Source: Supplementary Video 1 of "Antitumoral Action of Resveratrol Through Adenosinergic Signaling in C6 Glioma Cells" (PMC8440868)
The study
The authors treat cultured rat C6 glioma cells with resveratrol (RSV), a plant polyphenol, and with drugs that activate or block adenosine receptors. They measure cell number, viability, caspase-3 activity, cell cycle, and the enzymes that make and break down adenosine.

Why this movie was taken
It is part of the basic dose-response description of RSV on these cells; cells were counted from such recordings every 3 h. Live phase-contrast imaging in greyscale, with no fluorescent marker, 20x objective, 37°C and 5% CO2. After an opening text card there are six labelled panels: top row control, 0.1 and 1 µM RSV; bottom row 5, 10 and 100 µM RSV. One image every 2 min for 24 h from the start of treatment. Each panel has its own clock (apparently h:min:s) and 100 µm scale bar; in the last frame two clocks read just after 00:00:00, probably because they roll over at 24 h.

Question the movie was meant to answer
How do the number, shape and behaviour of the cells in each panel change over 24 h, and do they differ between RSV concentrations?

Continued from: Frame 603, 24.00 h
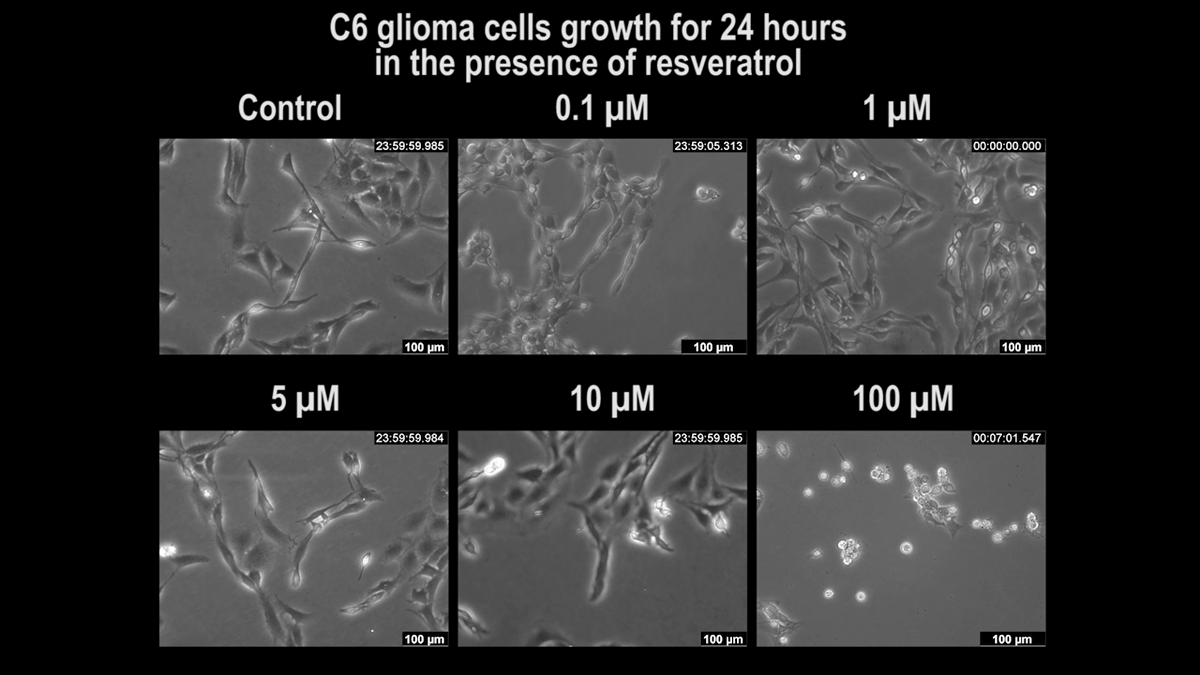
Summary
C6 glioma cells grow by repeating one cycle: they spread on actin-rich processes, round up, split and re-adhere. Rounding, furrowing and respreading often took about half an hour to an hour, though some daughters stayed compact far longer, one control daughter for over nine hours before it flattened. Cells entered mitosis within the first two hours or so in every field up to 10 µM, and new divisions continued past 20 h. Groups filled in, and neighbours made and broke contacts, sometimes because one of them rounded to divide. Mitosis this late makes a complete early G1 or S block unlikely at these doses.

At 100 µM, the cells first improved their attachment: a loose group drifted for half an hour, then settled and sent out processes, and by 7:37 the compact clump had flattened and the round cluster had extended. From about 10 to 12 h, cells at the clump's edge and along the strand began rounding, a clump cell let go at about 13:13, and by 17:37 most were round. By 24:07 few spread cells remained. At least one clump-edge cell became lobed after rounding, but no daughters clearly respread, so lasting loss of grip, arrest and death cannot be separated.

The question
The movie answers this partly. The contrast at 100 µM is clear: cells spread at 3:42 and 7:37 are mostly round by 17:37 and 24:07, while the other cultures remain spread and dividing. By a texture-based estimate, cell-covered area rises from about 24 to 50% of the field in control, 26 to 45% at 0.1 µM, 33 to 74% at 1 µM, 32 to 51% at 5 µM and 32 to 46% at 10 µM. At 100 µM it rises from 21 to 28% by about 8 h, then falls to 22%. Area is not cell number, and graded effects below 100 µM are not resolved: each dose has one field, starting densities differ, and cells enter and leave view. Apparent scale is also inconsistent, since the bars are longer at 0.1 and 100 µM and rounded cells at 10 µM look well over one and a half times as wide as control ones under the same bar. The 100 µM field was repositioned early, although its framing at 7:37, 17:37 and 24:07 is comparable. Shape alone shows neither viability nor adenosine signalling.

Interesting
1. The 100 µM cells spread for hours before rounding. The delay suggests accumulating damage, transcriptional change or altered redox balance rather than immediate membrane toxicity. Earlier work reports no lactate dehydrogenase release from C6 cells at 100 µM (reviewed in PMC5536011) and growth inhibition involving senescence and apoptosis (cited in PMC3113895), so rounding need not mean lysis. I am confident of the sequence in this field, not its cause. Vehicle controls, washout at 6 h, catalase, and live paxillin with caspase and membrane-integrity reporters would test it.

2. Prolonged rounding is not unique to high RSV. The compact control daughter eventually flattened, a 0.1 µM cell divided after about two hours round, and three other isolated 0.1 µM cells slid away after hours of rounding. Weak adhesion, mitotic delay and death therefore look alike for hours. Confidence is high for the events, low for any drug effect at 0.1 µM. Many matched fields with lineage tracking and a chromatin marker would separate these.

3. Neighbouring cells sometimes rounded together, as in the dense control group around 15:36 and at 5 µM around 10:24. Sisters may inherit similar cycle timing, or neighbours may share a local signal. Confidence is moderate for the timing, low for kinship. Long-term tracking with FUCCI and H2B reporters could compare sisters with unrelated neighbours.

